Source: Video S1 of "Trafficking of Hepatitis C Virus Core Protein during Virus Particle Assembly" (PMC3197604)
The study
The authors put a small tetracysteine (TC) tag into the core (capsid) protein of hepatitis C virus, strain Jc1, so that core can be labelled with a biarsenical dye and filmed in live, virus-producing human hepatoma cells (Huh-7.5). They ask where core goes in the cell while virus particles are being assembled.

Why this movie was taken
It is part of the basic description of core in infected cells, with no drug and no assembly-blocking mutation. The Huh-7.5 cells stably express GFP-ADRP (green), a protein marker of storage lipid droplets. They were infected with Jc1/core(TC) and labelled with ReAsH (red), which binds the tagged core, at 48 h post-infection. ReAsH is prone to photobleaching. Single merged view, spinning disc confocal, 60× objective, 37°C. The printed clock runs from 0 to about 44.5 min over 33 frames, about 84 s apart (the caption says every 90 s). Scale bar 17 µm.

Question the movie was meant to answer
Where is core located in live infected cells relative to ADRP-marked lipid droplets, and how do the core and droplet signals behave over time?

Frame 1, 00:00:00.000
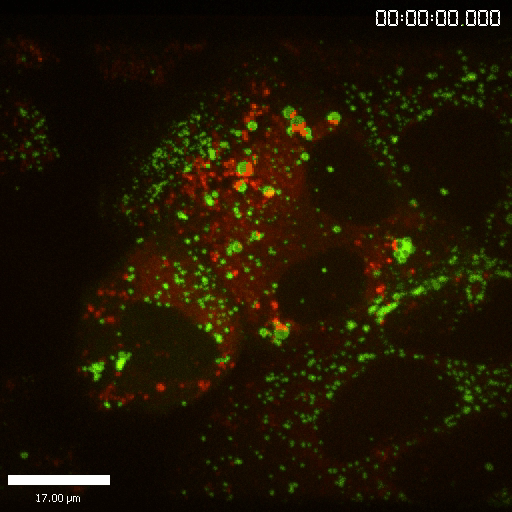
These hepatoma cells are making hepatitis C virus, and at 48 h their core protein is split between caps on the larger lipid droplets and a bigger set of separate puncta and patches. From other work, core is made and processed at the ER, moves onto storage droplets, and is then drawn off by viral assembly factors to package RNA and bud at ER membranes, so its location reflects the balance between storage and use. GFP-ADRP marks the surface of droplets, and ReAsH reports tagged core.

Only about a third of the bright core objects lie within 1.5 µm of the larger droplets. There core covers one side, as little as a quarter of the rim, as caps or abutting patches, mostly with little overlap. Probably these are places where droplet and ER membrane meet. Most small droplets carry no detectable core, and core is no closer to droplets overall than chance would place it. The separate puncta could be ER-associated core or trafficking intermediates; one frame cannot tell. The cytoplasmic haze, absent from nuclei, is several times stronger than in neighbouring cells, so much of it is probably core; in Jc1-infected cells core has been found mainly at the ER (PMC3141040). The neighbours probably are uninfected or express less core.

The movie now tests whether caps stay attached, whether puncta travel, and whether droplets move with them; fading ReAsH alone would not mean core loss.

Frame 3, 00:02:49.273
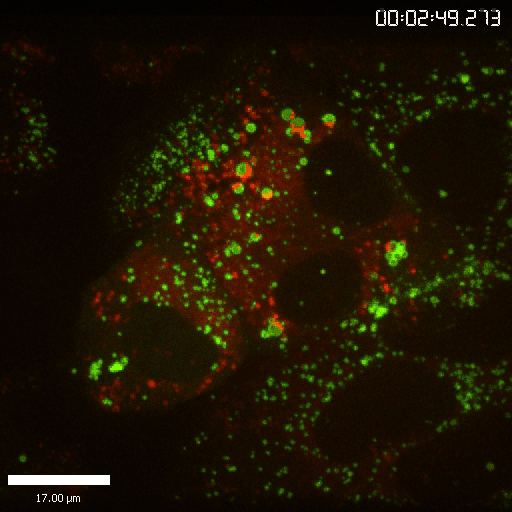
Core holds on to its large droplets while the droplets themselves move, which suggests stable attachment rather than chance neighbours. Beside the lower central nucleus, a droplet cluster shifts about 1 µm toward the nucleus with its core patch still on the same flank, and the capped droplet below that nucleus moves a similar distance with its cap. The capped group beside the upper nucleus keeps its arrangement. Each cap probably sits at a droplet-ER contact, or core is packed too tightly to spread round the surface.

Small droplets with little core rearrange more: along the border with the low-core neighbours, rows break up and a ring of droplets disperses into a loose group. In other cells, microtubule motors carry droplets, so transport is likely here, but 84-s sampling cannot separate it from jostling or movement in depth. Separate core puncta near the nuclei also change position, though individual paths are uncertain. Nothing yet shows core leaving a droplet.

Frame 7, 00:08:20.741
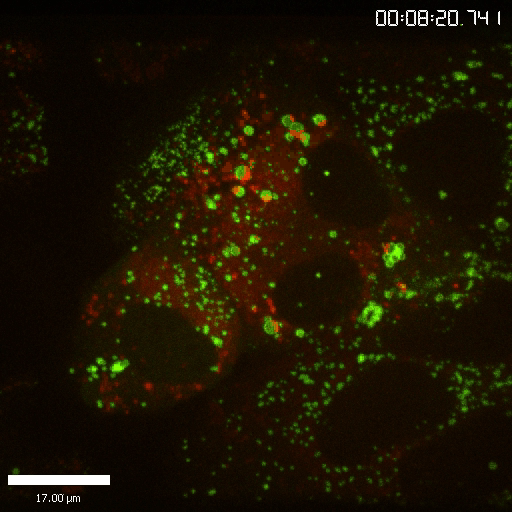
Large droplets keep their core caps, but the caps do not stay pointed the same way in the cell. The isolated droplet above the upper nucleus moves about 1.5 µm toward its capped neighbours, and its cap swings about 30° from the underside toward one side. On the droplet below the lower nucleus, the cap swings about 50°, from the upper side to the side that runs along the nuclear margin. The droplets may be rolling with attached core, or core and its ER contact may be sliding round the surface.

A bright droplet with no visible core, first touching that capped droplet, probably slips beneath it and travels 6–7 µm along the nuclear margin within about 4 min, then stops, as a motor-driven run would. Beside the lower nucleus, other ADRP-coated droplets gather over about 5 min, from a loose clump through an open horseshoe to a closed ring roughly 4 µm across. They remain separate, so this is clustering rather than fusion, perhaps around an unlabelled organelle.

Nearby, what is probably one core punctum travels 2–3 µm within one sampling interval, then lingers beside a small droplet; elsewhere, tagged core moves in stop-and-start runs averaging 2.5 µm (PMC3252379). Bright core signal drops by about a third, in caps and free puncta alike, while the haze barely changes. Equal loss in both suggests bleaching rather than release from droplets.

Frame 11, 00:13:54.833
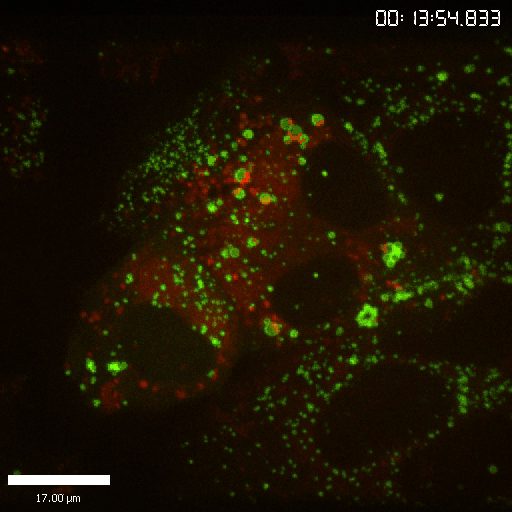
Core stays on its large droplets, and this time the caps barely turn: the capped group beside the upper nucleus and the core patch on the flank of the cluster beside the lower nucleus keep their orientation for over 5 min. The earlier reorientations therefore look episodic rather than like constant spinning, as expected if core is anchored to droplet and perhaps ER.

Small droplets with little core reorganise instead. Along the border between the upper central cell and its low-core neighbour, they gather into short rows within about 4 min. Rows broke up nearby earlier, so this alignment is probably dynamic, perhaps along microtubules or squeezed between nucleus and cell edge. The droplet ring persists, so it is a stable assembly rather than a passing arrangement.

Among the band of small droplets, a core punctum probably shifts about 2 µm in one interval, then lingers within 1 µm, repeating the move-then-pause pattern. ReAsH fades modestly while caps remain, fitting bleaching better than core release.

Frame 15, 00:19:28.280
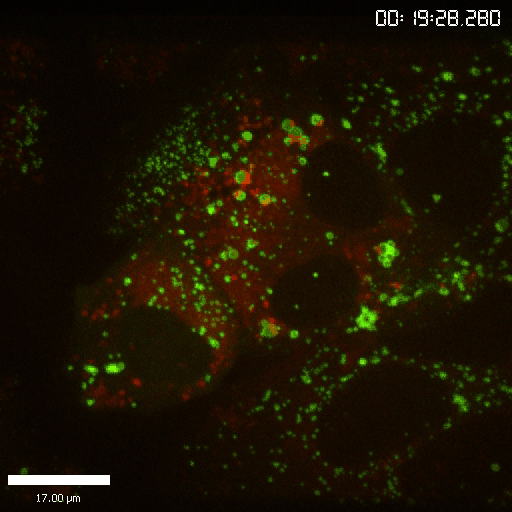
Core keeps its hold on the large droplets for another 5 min, while the cells mostly rearrange droplets with little core. The cap on the droplet below the lower nucleus and the patch on the nuclear side of the nearby cluster both stay in place, which supports anchoring.

The droplet ring tightens, mostly over about 3 min: its open centre shrinks to a small gap and its outline becomes lobed, so the droplets are packing closer or the ring is tilting. This weakens my suggestion that it surrounds a rigid organelle, and ADRP-marked boundaries inside still argue against fusion. In the neighbour below, a column of small droplets beside the nucleus condenses into a clump, while the row along the upper nucleus loses members, so such rows are short-lived.

Between these groups, an elongated core patch changes shape and orientation from one sample to the next yet moves only about 1 µm. It is probably a flexible ER-associated structure or several jostling puncta, rather than core in long-range transport.

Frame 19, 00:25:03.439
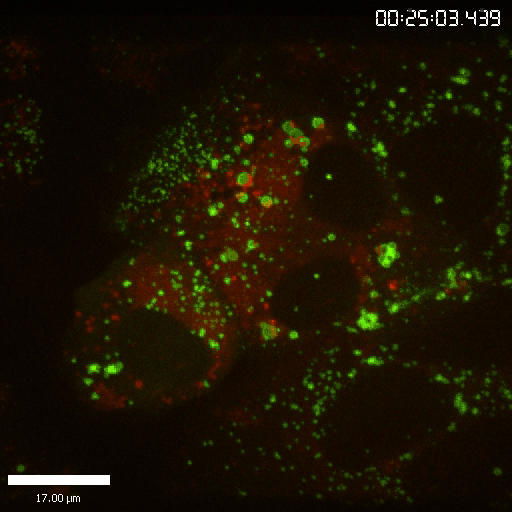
Core stays tethered to its large droplets for another 5 min. The capped group beside the upper nucleus and the patch on the flank of the droplet cluster between the two nuclei keep their places, with no clear core release. Small accompanying shifts are shared by neighbouring structures, so they look like cell or stage drift.

The core patch near the diagonal row of small droplets changes from elongated to compact, elongates again by about 23:40, then is compact at 25:03, staying within about 1 µm. This reversibility argues against long-range transport; a flattened body turning, or a few puncta jostling on one membrane, would fit. The nearby droplet row persists, so not all such rows are as short-lived as I suggested.

The former ring becomes a compact lobed clump, consistent with further packing or tilting. In the lower-left cell, core puncta beside the nucleus rearrange, but individual paths are ambiguous. ADRP spots within both central nuclear outlines barely move relative to the nuclei; they may be intranuclear droplets or droplets held in nuclear folds.

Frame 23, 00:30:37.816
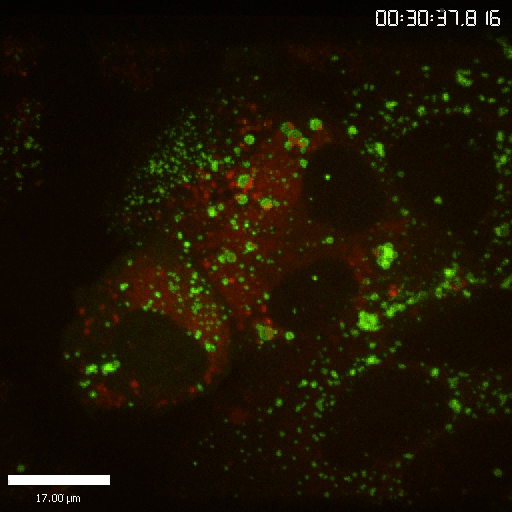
Core's two behaviours stay separate: it keeps its place on the large droplets, though more faintly, while droplets carrying little core keep regrouping. The capped group beside the upper nucleus and the capped droplet below the lower nucleus keep their arrangement. The cluster between the nuclei narrows slightly, and its core patch stays on the same flank but loses about half its remaining contrast over the cytoplasm, which bleaching or slow withdrawal of core could cause.

The diagonal row changes from a hazy streak into a chain of distinct droplets, mostly after about 28 min, while the upright column at its far end breaks up and its droplets fall roughly into line with the row. The streak was probably fast-moving or out-of-focus droplets; a shared microtubule track could explain the alignment. The nearby core patch drifts about 1 µm toward the row, mostly after 28 min, and ends beside its droplets, which could be contact or crowding.

In the upper-right low-core neighbour, a droplet cluster opens into a horseshoe, suggesting such shapes need little core. The former ring stays compact, but its small central gap persists.

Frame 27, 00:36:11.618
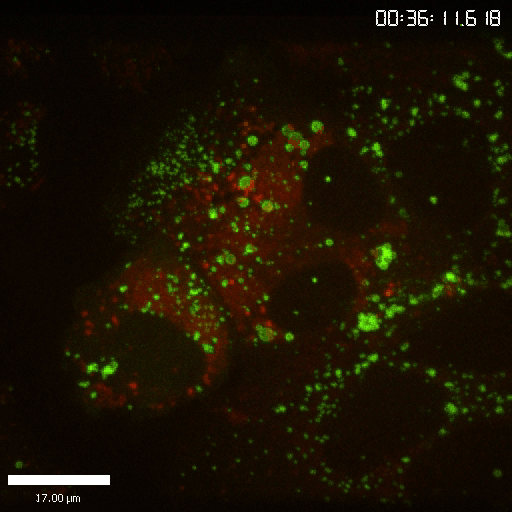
Core that can still be seen keeps to the same sites, while droplets with little core form associations that come and go. The cap on the droplet below the lower nucleus holds its position. The patch on the flank of the cluster between the two nuclei is now faint but in place, and core over the capped group beside the upper nucleus looks weaker. The crescent beside the large droplet in the upper central cell stays bright, so caps are fading to different degrees. Bleaching, depth changes or some core withdrawal could all contribute.

The diagonal row blurs into a nearly continuous streak at about 33 min, then separates into clumps with gaps, so its earlier resolution into a chain was reversible. The nearby core patch elongates again and drifts under 1 µm back from its previous position, favouring a passing encounter with the row over stable docking.

In the upper-right low-core neighbour, the horseshoe persists for several minutes, then becomes an irregular clump. At that cell's far edge, a larger, dimmer droplet already has bright ADRP signal on one side. Between about 33 and 35 min that signal shifts to an adjoining side and spreads along it. These are probably small droplets sliding round a larger one, or the group turning; fusion is not shown.

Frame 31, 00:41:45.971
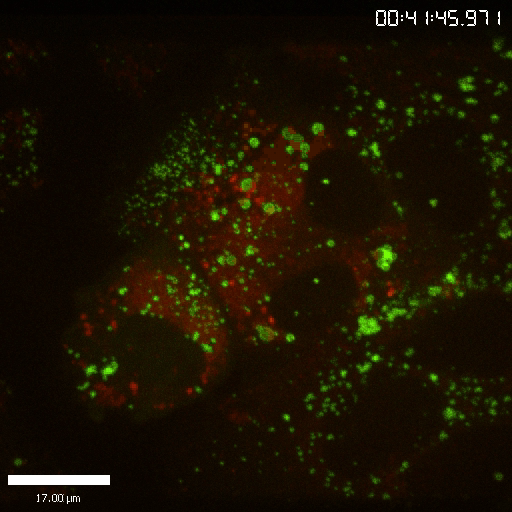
Core stays on one side of its large droplets wherever it can still be seen. The patch on the flank of the cluster between the two nuclei stays put but is only a little brighter than the cytoplasm, and the capped group beside the upper nucleus keeps its arrangement with weak core. The crescent in the upper central cell holds nearly steady, and so does the cytoplasmic haze beside the upper nucleus. Fading has therefore almost stopped, and no core is seen collecting nearby. Above the droplet below the lower nucleus, a core punctum sits slightly farther out, under 1 µm, too little to call release.

The core patch near the diagonal row stays in place and now looks like a bright punctum beneath a dimmer one, tilting between samples. That favours a few linked or jostling puncta over a single flattened body. Most core puncta beside the lower-left nucleus also barely move.

Droplets with little core remain restless. In the lower neighbour, those beside the nucleus loosen into an open, arc-like group by about 39 min, while at the far edge of the upper-right neighbour, scattered droplets gather into a clump. The diagonal row keeps its course, so some shared track or boundary probably guides it.

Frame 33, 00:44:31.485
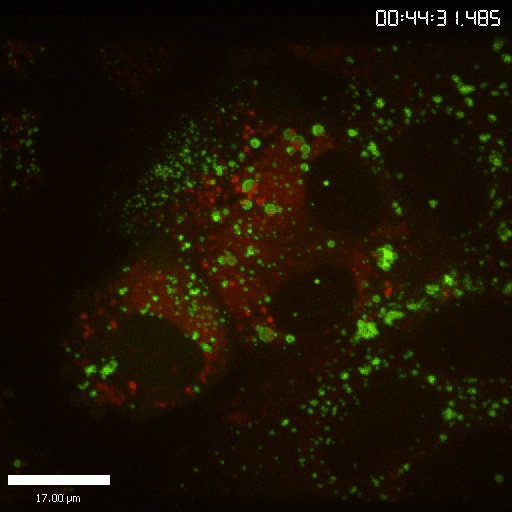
Core ends the movie on one side of its large droplets, but most caps are faint. The patch on the flank of the cluster between the nuclei and core in the capped group beside the upper nucleus remain in place just above the cytoplasmic haze, while the crescent in the upper central cell is still clear. No core is seen moving off a droplet. That fits an anchored pool read by a fading dye, but slow withdrawal for assembly could look the same. The core patch near the diagonal row turns nearly upright but moves only about 0.5 µm, so it still looks tethered.

Droplets with little core keep rearranging. The lower end of the diagonal row slides just under 1 µm away from its upper end, and the row separates into clumps with clearer gaps, so its members are only loosely linked. In the upper-right neighbour, a compact clump opens into a short string, mostly after about 43 min, again with little core present.

Core-bearing droplets are therefore the steadier ones, but they are also larger, so core itself need not be what restrains them.

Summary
In HCV-producing hepatoma cells, core made at the ER moves to storage droplets and is later drawn into assembling particles (known from other work). At 0 min, core caps the larger droplets near the central nuclei, but about two-thirds of bright core objects are separate puncta and patches, and most small droplets carry little. Between 0 and 8 min caps move with their droplets and two swing by 30° or more; one core punctum probably travels 2–3 µm in a single interval and then slows. Later core patches mostly stay within about 1 µm of their surroundings.

Droplets with little core regroup throughout. One probably runs 6–7 µm between 3 and 7 min. A loose clump beside the lower nucleus becomes a ring by 8 min and a compact clump by 25 min, while nearby rows form and break.

Bright core signal halves by 8 min, falls to about 40% by 14 min and levels off near 30% after about 25 min. Caps and free puncta fade alike over the first 14 min, which favours bleaching over release from droplets. Haze beside the upper nucleus hardly changes, so uniform bleaching is not the whole account. Later, caps differ: by 44 min several are faint, while a crescent in the upper central cell keeps about 40%.

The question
The movie answers location fairly clearly and behaviour only partly. Core sits on one side of large ADRP-marked droplets, with limited overlap, and also in puncta, patches and diffuse signal. Other work on tagged core also saw rings or crescents on larger droplets, stop-and-start runs averaging 2.5 µm, and quick bleaching of the dye (PMC3252379). In the paper's movie of the D88 mutant, whose core is non-motile, core forms complete rings on the droplets examined. Those rings dim within a minute without moving away. The partial caps here fit core being drawn off for assembly, but this movie does not show that step. Bleaching, lack of depth and 84-s sampling prevent conclusions about core release, directed transport or virus assembly.

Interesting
1. Bright core fades while the haze beside the upper nucleus barely does. The haze is several times stronger than in low-core neighbours, so it is probably partly ER core, as reported for Jc1 (PMC3141040). It might be refreshed by new core or exchange dye. The difference is measured; its cause is uncertain. Measure both pools through z-stacks, with untagged virus, fixed-cell bleaching controls and an assembly-blocking mutant.

2. In the low-core neighbours, ADRP spots become fewer and larger between 0 and 44 min: counts fall by about half in the lower-right cell and a quarter in the upper-right. The fine field in the upper central infected cell also loses about a quarter, but without its spots enlarging. This could be clustering, fusion, lipolysis, light stress, focus change or fading ADRP signal, itself down by over a quarter. A link to core is not shown. Image neutral-lipid dye in 3D, with infected and uninfected cells and reduced light.

3. ADRP spots within both central nuclear outlines barely move relative to the nuclei, even as the upper nucleus shifts about 2 µm. They may be nuclear droplets, which Huh7 hepatoma cells can form (PMC6349838), or droplets held in envelope folds. Persistence is clear, location uncertain. Use z-stacks with nuclear-envelope and neutral-lipid markers, or correlative electron microscopy.

